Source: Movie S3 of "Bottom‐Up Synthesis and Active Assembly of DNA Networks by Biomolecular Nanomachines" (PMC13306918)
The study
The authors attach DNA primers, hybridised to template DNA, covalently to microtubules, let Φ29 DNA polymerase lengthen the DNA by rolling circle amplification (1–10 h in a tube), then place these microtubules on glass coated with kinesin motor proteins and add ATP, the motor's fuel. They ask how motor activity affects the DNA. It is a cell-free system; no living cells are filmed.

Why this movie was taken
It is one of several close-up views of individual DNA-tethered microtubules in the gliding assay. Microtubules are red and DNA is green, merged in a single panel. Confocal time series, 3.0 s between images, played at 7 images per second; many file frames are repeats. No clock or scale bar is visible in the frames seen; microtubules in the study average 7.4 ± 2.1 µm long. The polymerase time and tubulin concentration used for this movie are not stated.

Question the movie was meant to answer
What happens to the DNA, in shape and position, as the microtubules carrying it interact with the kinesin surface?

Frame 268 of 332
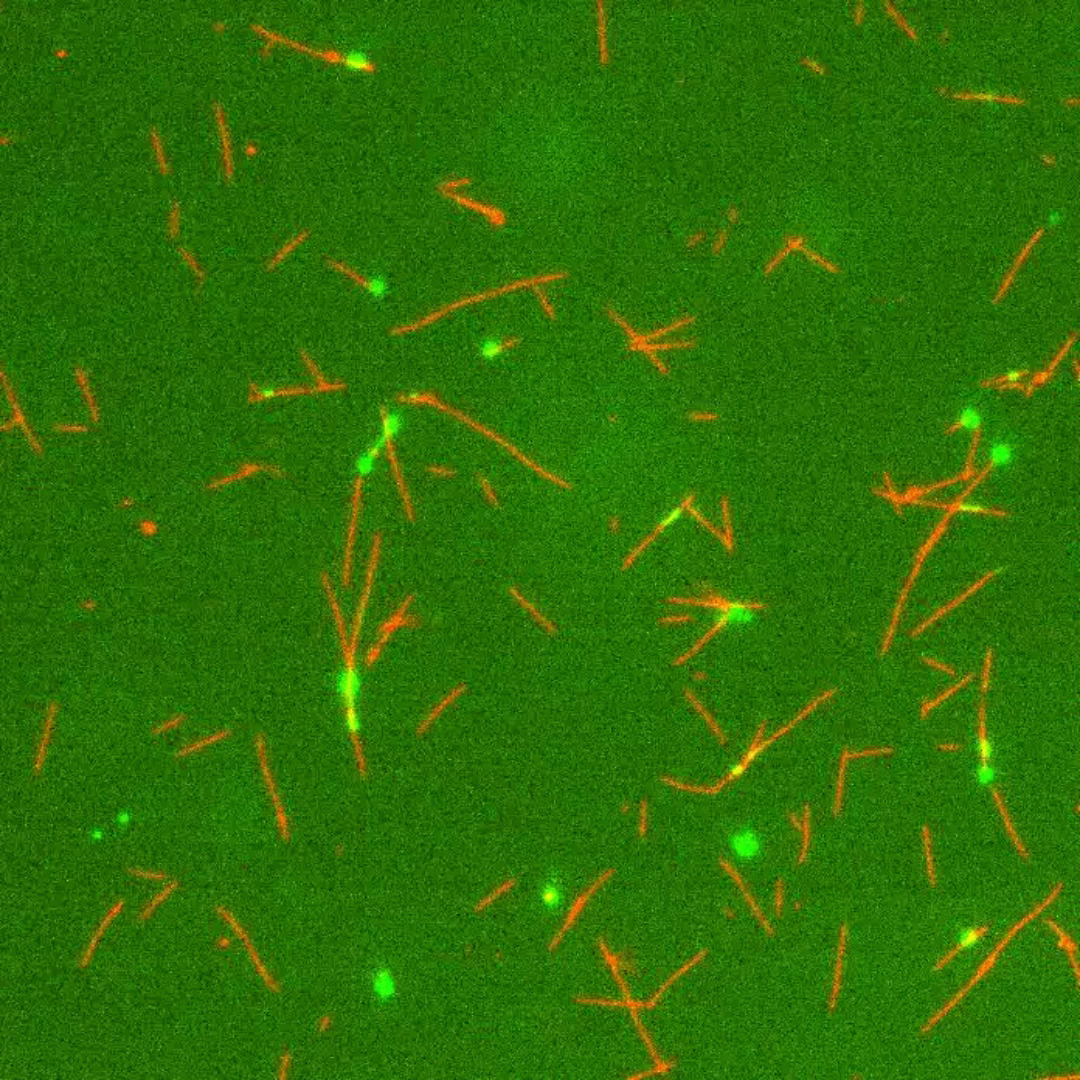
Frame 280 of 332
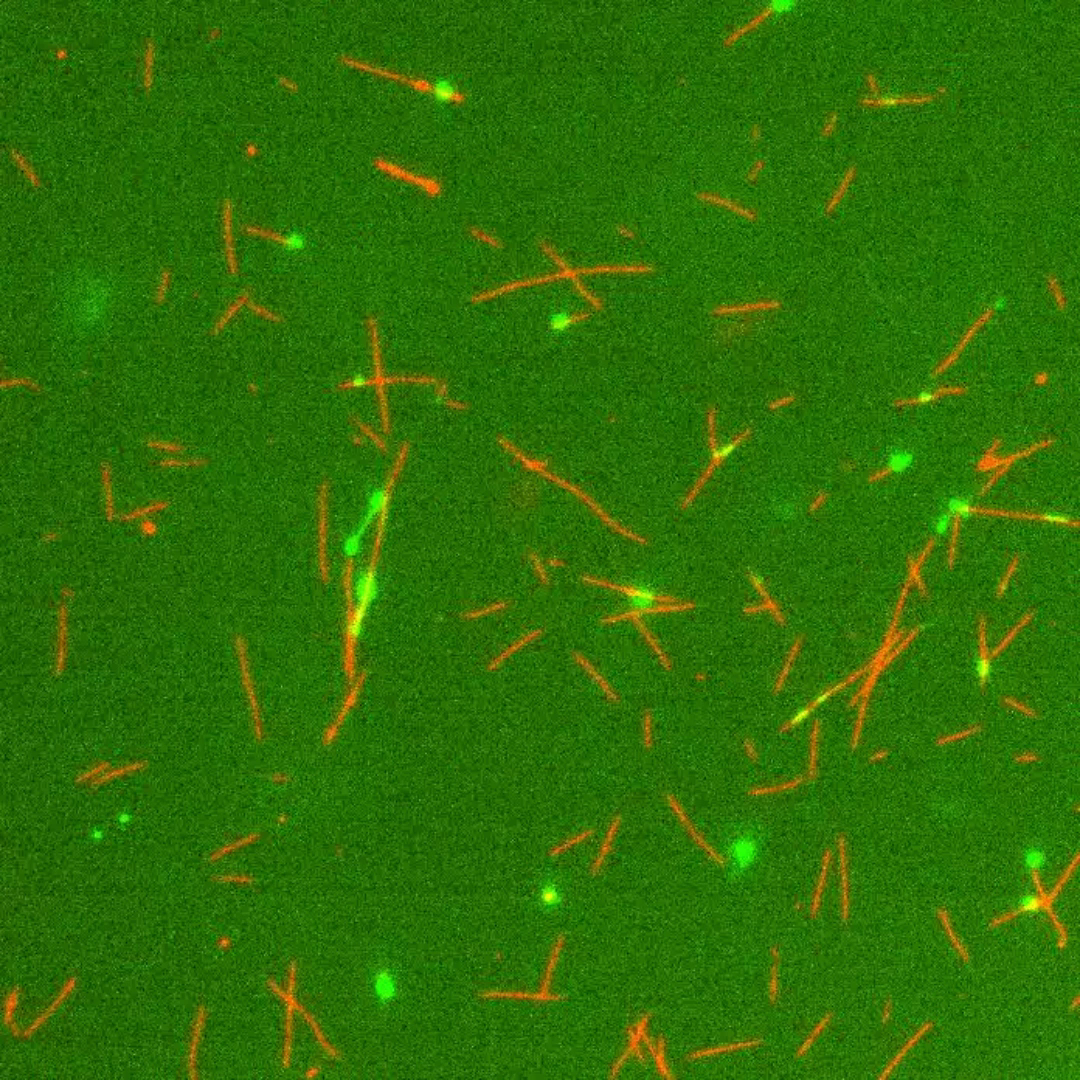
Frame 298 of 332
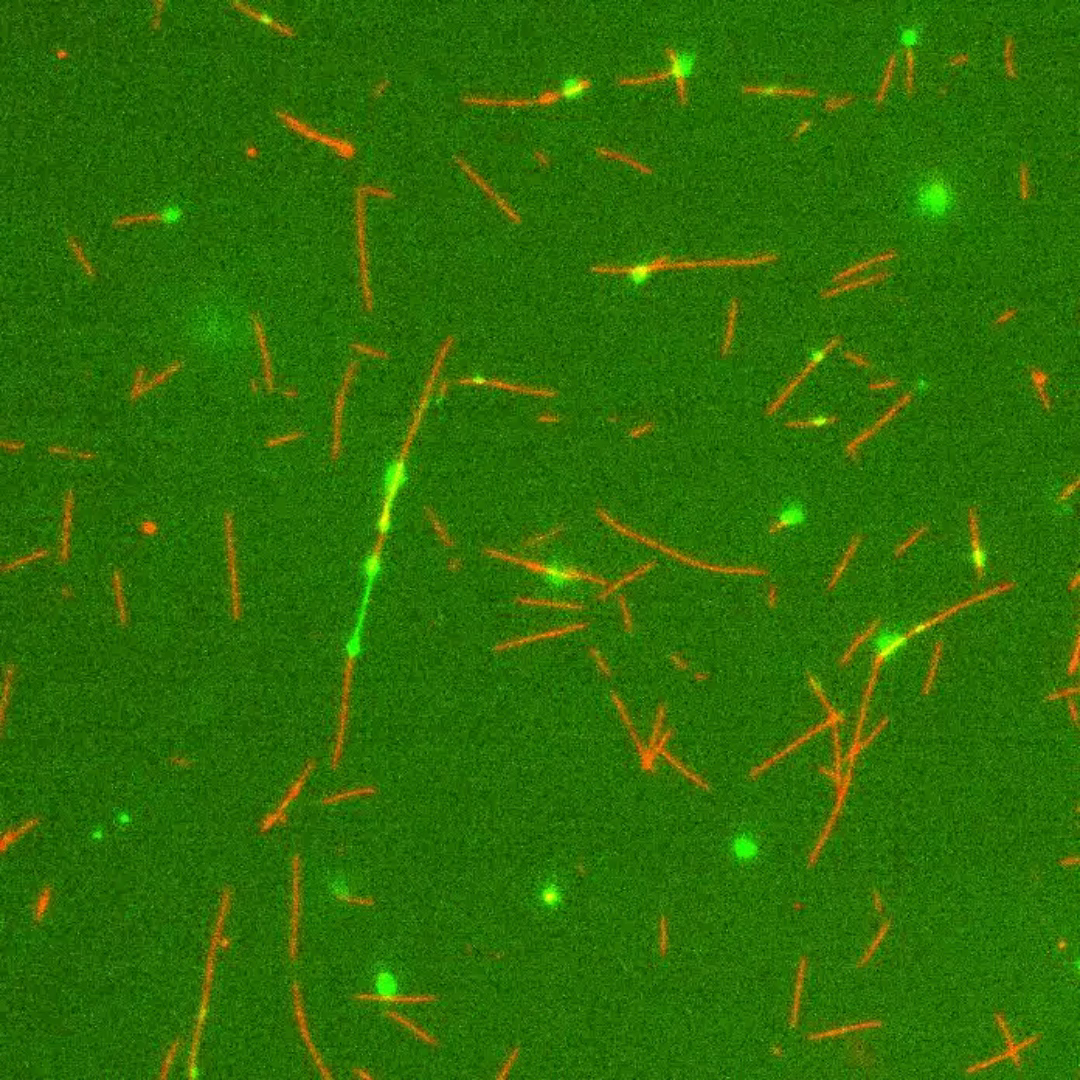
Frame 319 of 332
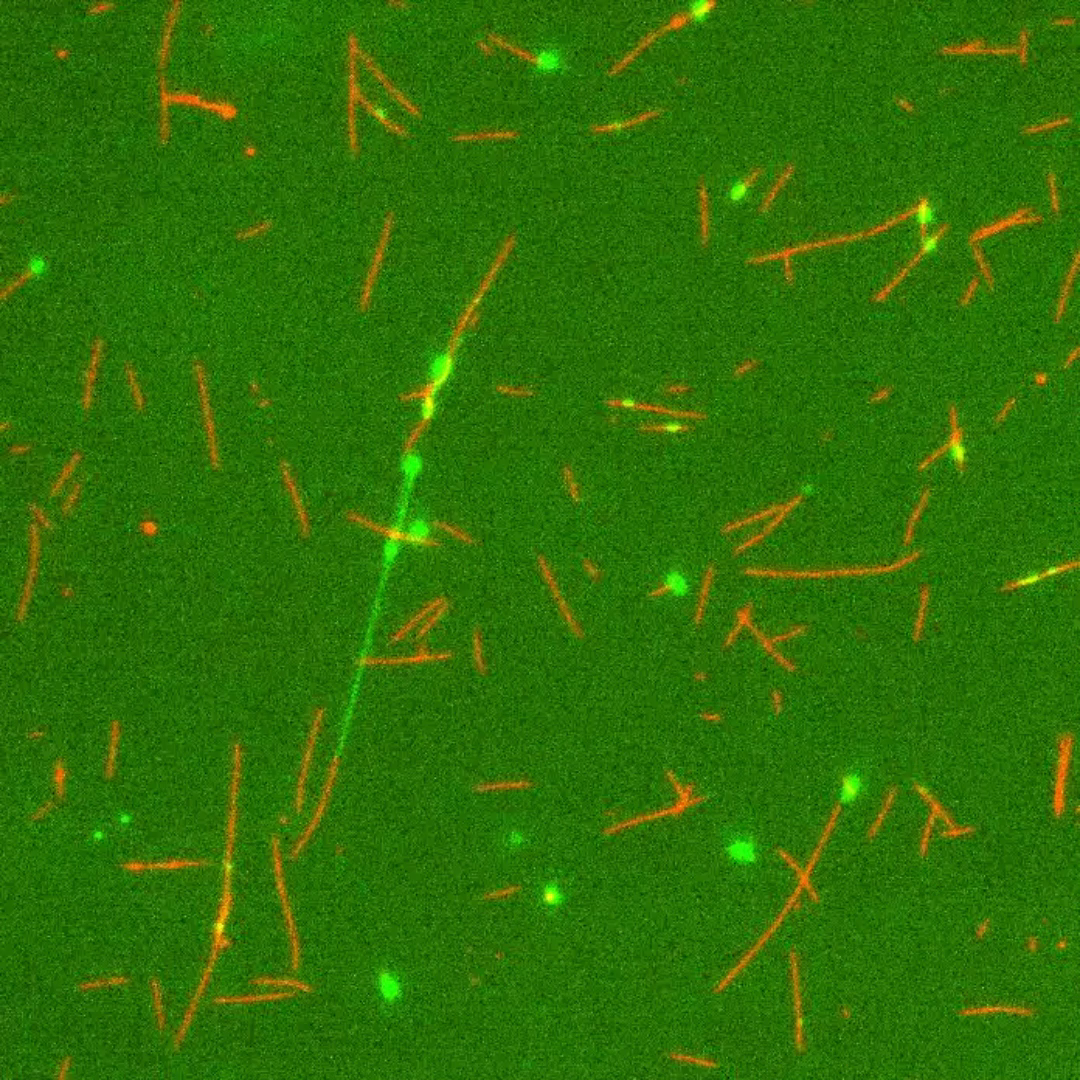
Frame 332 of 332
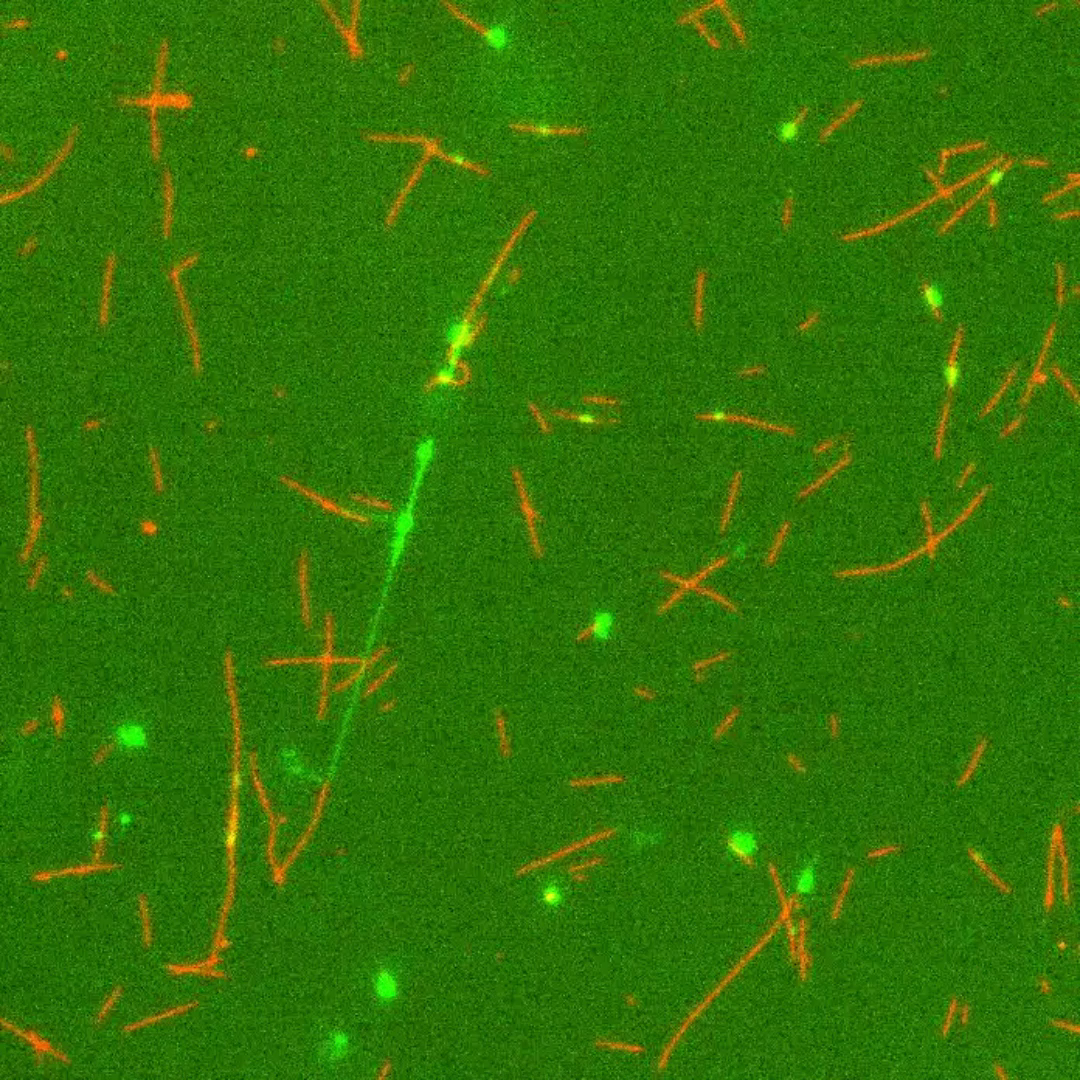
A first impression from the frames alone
Linked microtubules slow together as the DNA line lengthens, with a brief recovery when a bead slips. The lower linked microtubule falls to about 1 µm per 3 s, recovers to about 1.7 µm after a bead slips, then falls to about 0.5 µm. The DNA clump on the upper one also slows, while unlinked microtubules keep near 2 µm. Recovery on slip is hard to explain by ATP loss or surface variation. From established knowledge, kinesin stalls at several piconewtons per motor and long microtubules usually engage many motors. Real slowing would therefore imply either few engaged motors or a thread of several load-sharing strands (inference). The thread could act as an internal force gauge. Late contacts with neighbouring filaments confound the last steps.

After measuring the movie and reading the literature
DNA-linked microtubule slows, recovers as thread slips
In one filmed pair of microtubules pulling a shared DNA thread apart, one of the two slowed to about half speed, regained most of it as the thread slipped and paid out, then slowed again; this fits the thread acting as a brake, but the force was not measured.

What could not be tested comes first. This is one event in one pair; no force was read, the thread was not cut, and kinesin density was not varied. The cause is therefore inferred.

A pair of microtubules gliding apart on kinesin pulls a DNA line between them. Free filaments in this movie advance a median 2.06 µm per 3 s, and two steps in a row below 1.3 occur in 1 of 666 cases. The lower linked microtubule moved normally while its DNA was slack, then fell to 1.01 and 1.28 as the line tightened. A DNA bead on its tail let go and a thin thread paid out, the gap growing from 0.6 to 7.4 µm in two images. Speed rose to 1.72 and 1.70, at the lower edge of normal, then fell to 0.94 and finally 0.47. A second tracker agrees where it could follow. Only this one of the two shows the full sequence; the upper one slows clearly only late.

Tension fits best. Neighbours did not slow. The distance between the DNA beads fell from 6.2 to 4.8 µm on the slip and rose before the second slowing. Late, the upper microtubule's rear keeps near-normal speed while its front slows, and the object shortens from 17.0 to 14.6 µm as the rear folds behind the DNA clump. That points to a load at the clump, if this is a single filament, which was not resolved.

Several measurements cut the other way. Line length is not the gauge: it more than doubled while speed rose. Bead distance does not map to speed. The single slow case among free filaments is itself a DNA carrier with no line seen. A second pair stretched DNA and recoiled while averaging about 2 µm per step, though its step-by-step tracking failed. The tip may have touched another filament at frame 296, and from 321 it clearly meets one while a DNA-bearing filament drags the thread.

In S2 a short microtubule at a thread end barely moves over 114 s, but could be stuck; S5 is confounded.

The source paper already reports balance at full extension and resumption on breaking; single-motor DNA tensiometers show the same principle. What remains new is graded slowing with partial recovery on a slip, and the fold, in one pair. For this pair, the paper's 'largely unaffected' seems too strong.

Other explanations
1. ATP loss or field-wide slowing: under 2%; unlinked median flat.
2. Poor surface patch: about 5% for the early dip; regional neighbours normal.
3. Contact with other filaments: about 12% for the early dip, about 40% for the late slowing. Nearest other red object to the lower tip is 1.36 µm (300) and 1.79 (304) during the dip and equally close, 1.39 (308), on recovery; but at 296 the filament's red region is merged with others, so contact at the start is not excluded. It is 0.35 µm at 321, with a kinked V by 326 and a DNA-carrying filament bending the thread at 321-330.
4. DNA cargo dragging on glass or motors: about 8%; the bead was carried at 1.77-2.07 before, but one carrier with no line seen did slow.
5. Tracking artefact: under 3%; tail and centroid agree.

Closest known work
Nearest: PMC13306918 (source, opened): same assay, stall at full extension and resumption on break. Left as new: graded slowing with partial recovery on a slip without a break, and the late fold of the rear, in one pair.
PMC13384492 (opened passages): single kinesins stretch ~1 µm DNA at near-unloaded speed, stall and slip. Same logic; single motors, defined dsDNA, no gliding pair. It cites Diez et al. 2003, which I did not read.
PMC5685778 (opened passages): gliding microtubules against an optical trap pause at ensemble stall forces; kinesin-5, calibrated.
PMC13159159 (opened passages): kinesin-1 buckles anchored microtubules; surface anchor, no DNA.
PMC6904222 (abstract only): force-gliding with 2-8 kinesin-1. 'Forcemeter' work is a memory lead that a check did not find. Source refs 40-43 were not identified or read.

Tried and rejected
Field-wide or regional slowing, and drift: not seen. Speed as a function of line length: rejected. Simple mapping of speed to bead distance: not supported. Stall-then-resume search in S5: empty, and missed the known case, so not counted. Step-by-step speed of the pair-2 leading tip: tracking failed (0.25 to 4.35 per step), so only averages are used. Automatic positions where beads merge or filaments cross (lower tip at 313, lower bead after 321, upper tip 287-296) were not used. Not resolved: whether the upper red object is one ~17 µm microtubule or two overlapping ones; if two, the fold would need another reading.

